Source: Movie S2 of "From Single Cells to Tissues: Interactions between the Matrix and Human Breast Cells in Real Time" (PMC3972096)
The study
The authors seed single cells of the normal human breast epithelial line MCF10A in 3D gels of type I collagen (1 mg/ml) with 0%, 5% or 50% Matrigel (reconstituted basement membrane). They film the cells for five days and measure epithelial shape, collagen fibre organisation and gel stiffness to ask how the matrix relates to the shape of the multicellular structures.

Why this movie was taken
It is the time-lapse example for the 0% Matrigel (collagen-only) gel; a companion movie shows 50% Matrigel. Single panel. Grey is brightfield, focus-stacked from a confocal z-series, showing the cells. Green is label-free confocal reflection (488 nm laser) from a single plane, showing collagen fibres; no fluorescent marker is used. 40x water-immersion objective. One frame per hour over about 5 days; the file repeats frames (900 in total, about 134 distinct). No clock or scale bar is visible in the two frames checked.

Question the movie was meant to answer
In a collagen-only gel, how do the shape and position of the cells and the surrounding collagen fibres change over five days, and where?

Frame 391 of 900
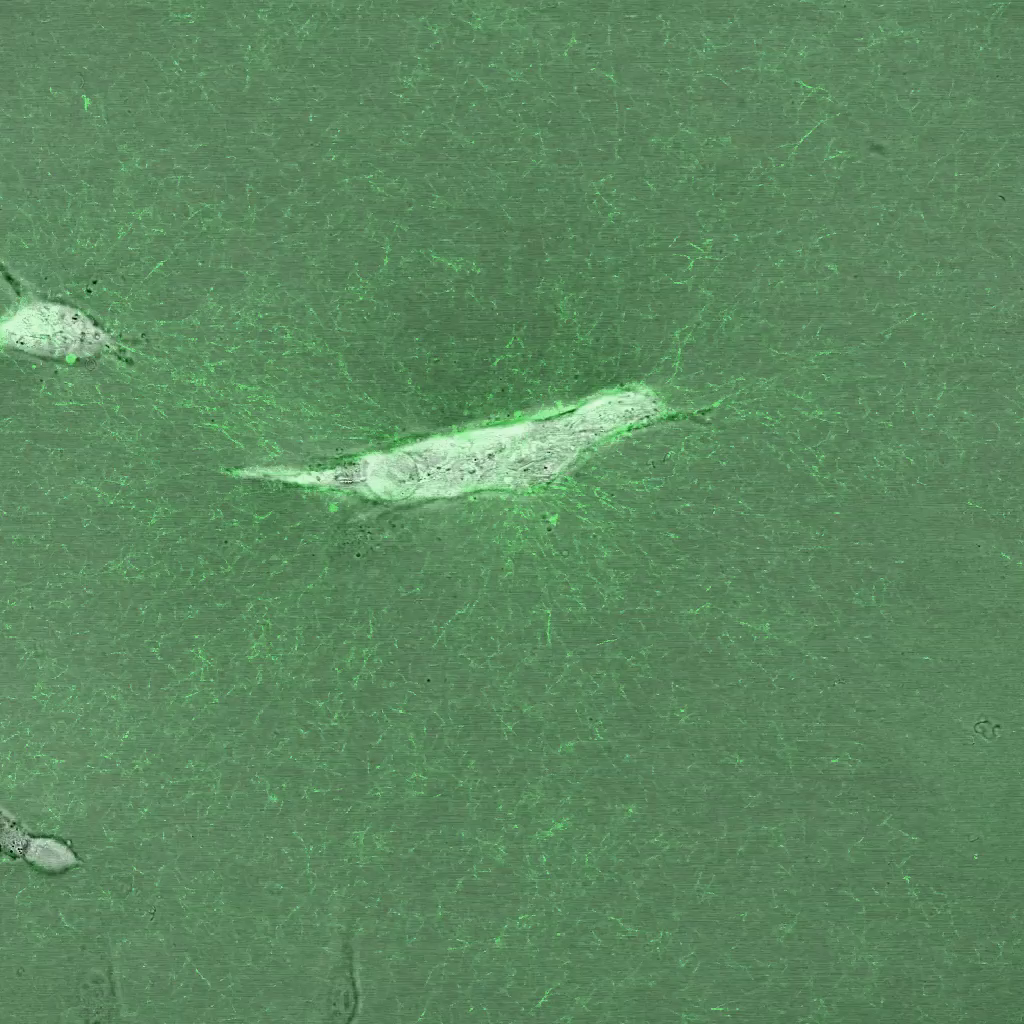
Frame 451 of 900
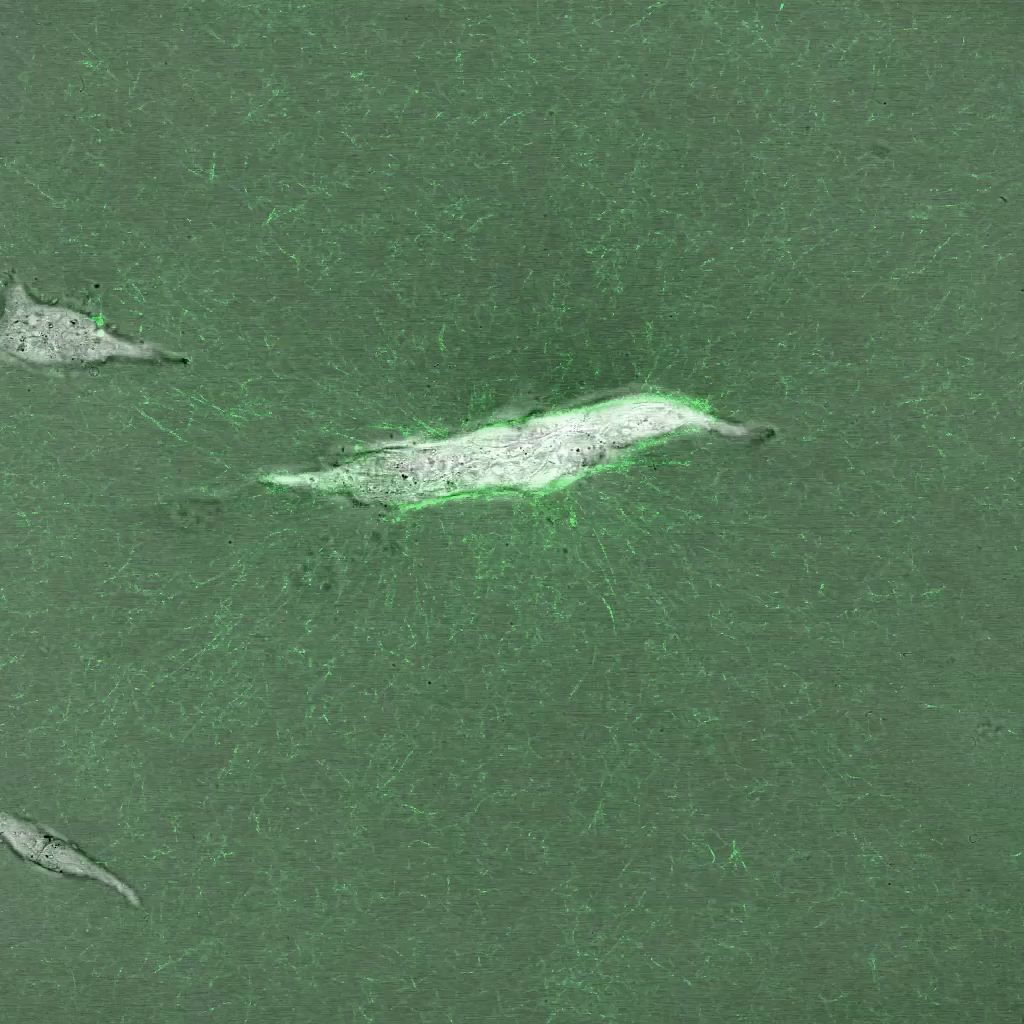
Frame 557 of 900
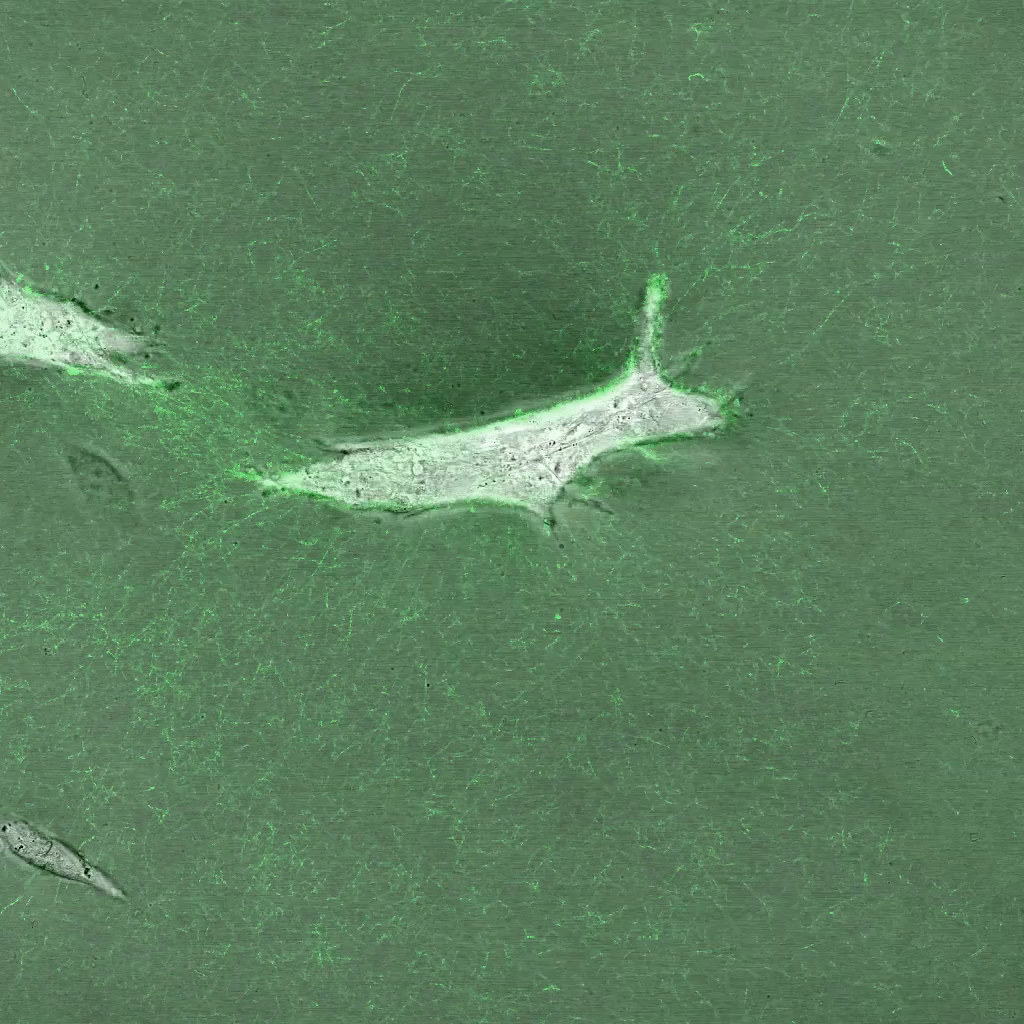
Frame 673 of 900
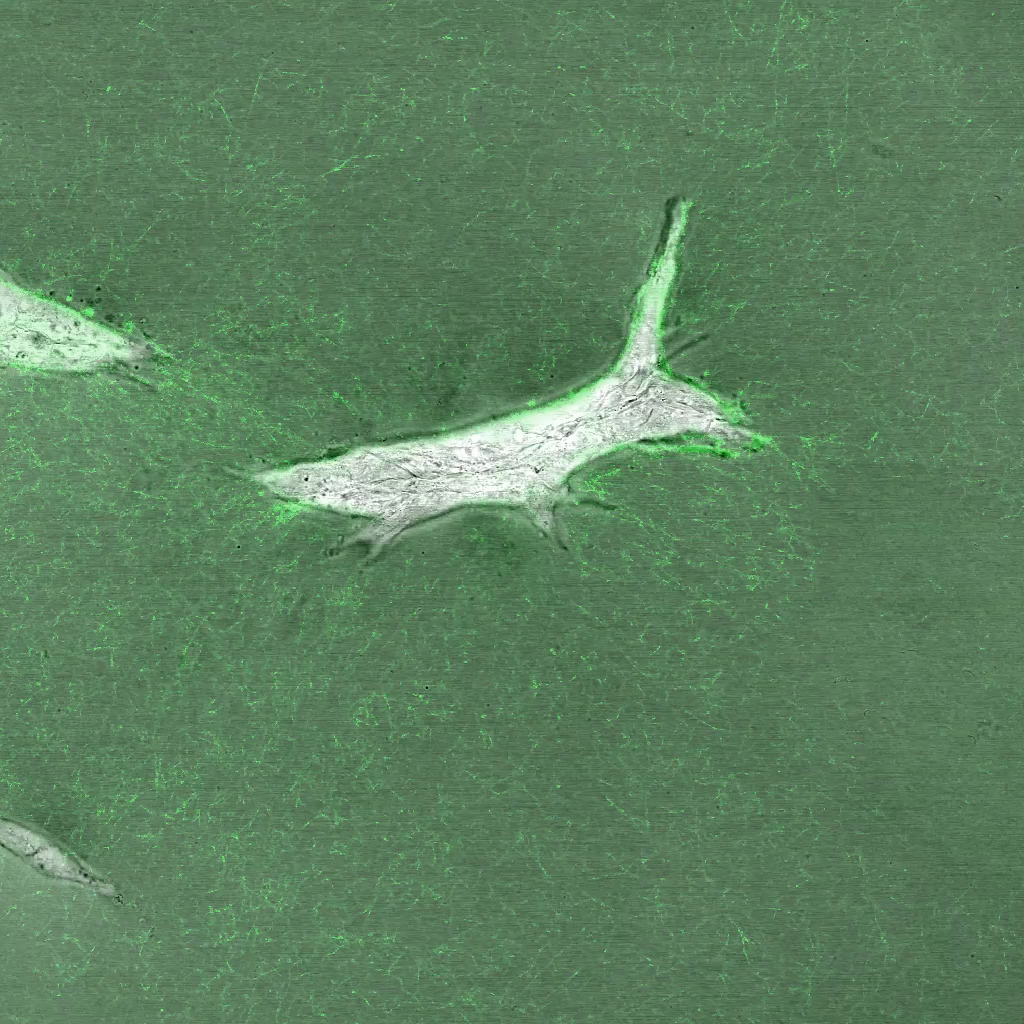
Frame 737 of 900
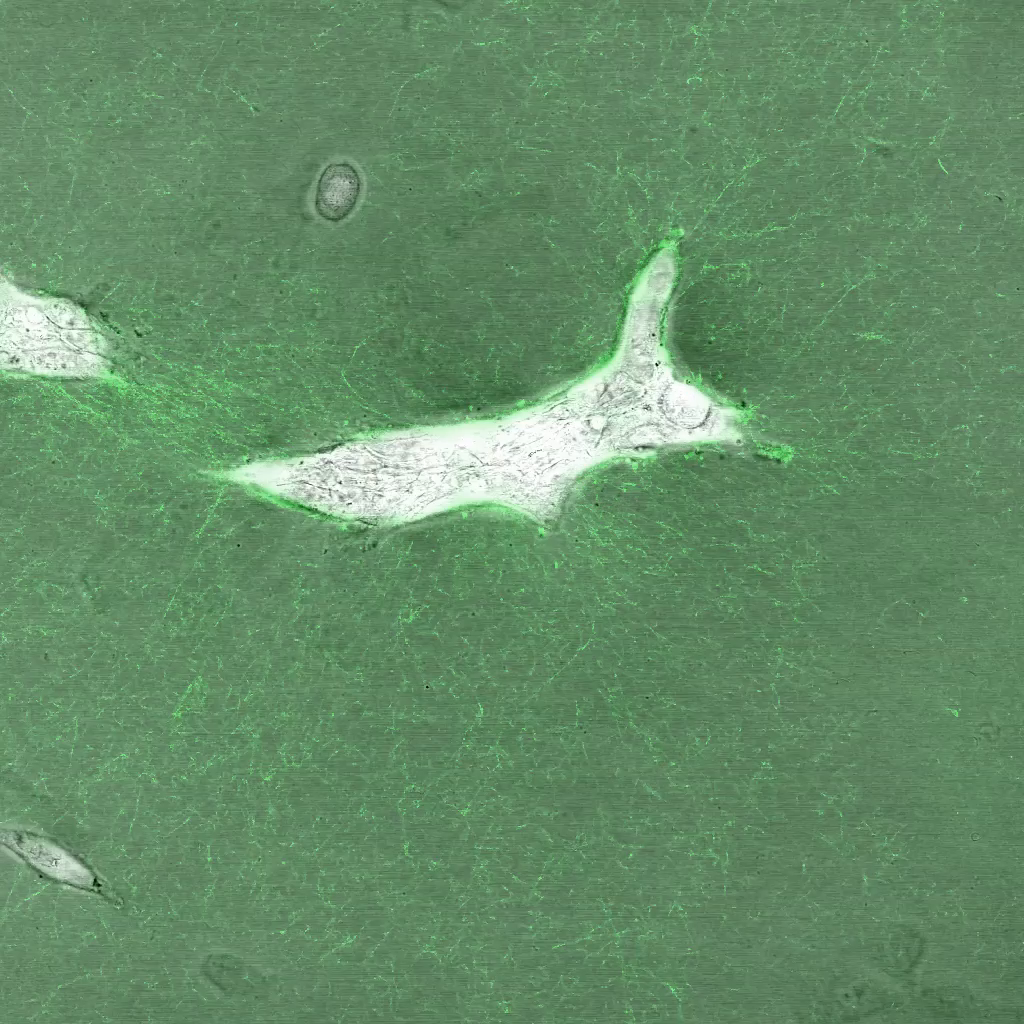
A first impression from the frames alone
A dense collagen band spans two multicellular structures that never close the gap. Seen: oriented fibres fill the gap from about 381-391, become dense by 533-557 and persist to the end. Neither tip makes contact, although both structures are long and active. Known: contractile cells can align fibres between them and couple mechanically. Unexplained: if aligned fibres promote invasion, the tips might be expected to migrate along the band and fuse. A standing gap suggests balanced tension, compacted collagen acting as a barrier, or local growth limitation.

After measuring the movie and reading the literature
Collagen band between two breast cell cords
In one pair of neighbouring breast cell clumps, the collagen between them becomes a loose aligned band while the clumps stay about 40-65 micrometres apart, a band that the source paper already maps and a gap that is not surprising because it says merging into a network takes about two weeks.

What could not be tested comes first. This is one pair of structures in one movie. Nothing was cut, no force was measured and depth is unknown, so why the gap stays open cannot be told from this film.

What is seen is solid. A cord of MCF10A cells lies in a collagen-only gel near a second structure at the left edge. The file holds 60 distinct images, each repeated 15 times. From frame 377 on, the space between the two was the densest of six boxes in 33 of 35 images and the most aligned with the gap axis in 33 of 35. Fibre density peaks at frames 527-640 and then falls slightly. The tips touch in 0 of 38 images from frame 331 on. Hand-read distance stays at 118-191 px, about 40-65 um, with no significant trend in 18 images.

Several results narrow the story. Alignment is not new at 381: it is present in about half the earlier images. It weakens as density rises, so the band is a loose zone rather than a cable. Beyond the cord's free tip fibres are thinner in 9 of 9 images, but are more aligned than in the gap in 2 of 9, so a single structure can align collagen by itself. A second, more distant pair shows no comparable band. The random-box test supports alignment clearly in only 9 of 14 images. Finally, the left structure brightens just before the band thickens, as if it entered the single reflection plane; part of the rise may be optical, although the link disappears after frame 481.

The likeliest cause is ordinary: two contractile structures whose fibre fields overlap. The authors' actin staining fits, and they state that long-range tension lets structures merge, giving a network after two weeks. Short filming may thus explain the gap, but the lack of any clear approach leaves balanced tension, a barrier and different depths open. Protrusions enter the zone and withdraw, which argues only mildly against a barrier.

The finding is already in the source paper. Fig. 6 shows this field at day 5 with high density and strong alignment in this gap; Fig. 5 shows the fibres and the open gap. The nearest other paper opened, PMC11244807, describes tethers between contractile clusters. Left over are the tip-distance record and transient probing in one pair. I score it low.

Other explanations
(a) Focus contribution: the fibres come from one plane. The edge structure brightens from +10 (frame 433) to +98 (497), as if entering that plane, just before the band thickens. Its brightness correlates with gap excess from 331 on (rho 0.64, n 38) but not from 481 on (rho 0.13, n 28). About 35% that it adds substantially to the rise; about 7% that it explains the whole band. (b) Tips at different depths: untestable because brightfield is focus-stacked; about 15%. (c) Collagen barrier stops the tips: untested; protrusions do enter the zone and retract; about 8%. (d) Balanced tension holds the gap: compatible with the fluctuating distance, untested; about 12%. (e) One-sided: mainly the cord's own radial pull, which also aligns fibres at its free tip. For: early alignment and 2 of 9 free-tip images; against: density is higher in the gap in 9 of 9; about 20%. (f) Noise or display scaling: disfavoured, same-frame controls do not follow. Percentages overlap because several can hold together.

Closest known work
PMC3972096 (opened): the same field and the same dense, aligned gap in Fig. 6; left over is the tip distance over time and the transient probing. PMC11244807 (opened, passages): nearest other paper; models and reviews densified aligned tethers between contractile cells and clusters including mammary acini, and cites cells advancing along them. Same: tether between neighbours. Differs: computation, no long-lived open gap measured. PMC3896145 (Shi et al. 2014, mammary acini): attempted, not in the open collection. PMC4773852 (abstract only): spheroids orient collagen up to five radii away.

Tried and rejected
Automatic tip gap gave 34-417 px because fibres joined the masks; replaced by hand reading by one reader. My first counts of images mixed in compression keyframes as new images; recounted on 60 distinct images. The gap's random-box rank at 557 is low (0.64), perhaps because the cell mask removes part of the gap (density 0.050 without mask, 0.018 with it), which is inference. Movie S1 was tried and cannot test a two-structure gap. Searches for a standing, non-closing gap returned none in the titles and openings seen.

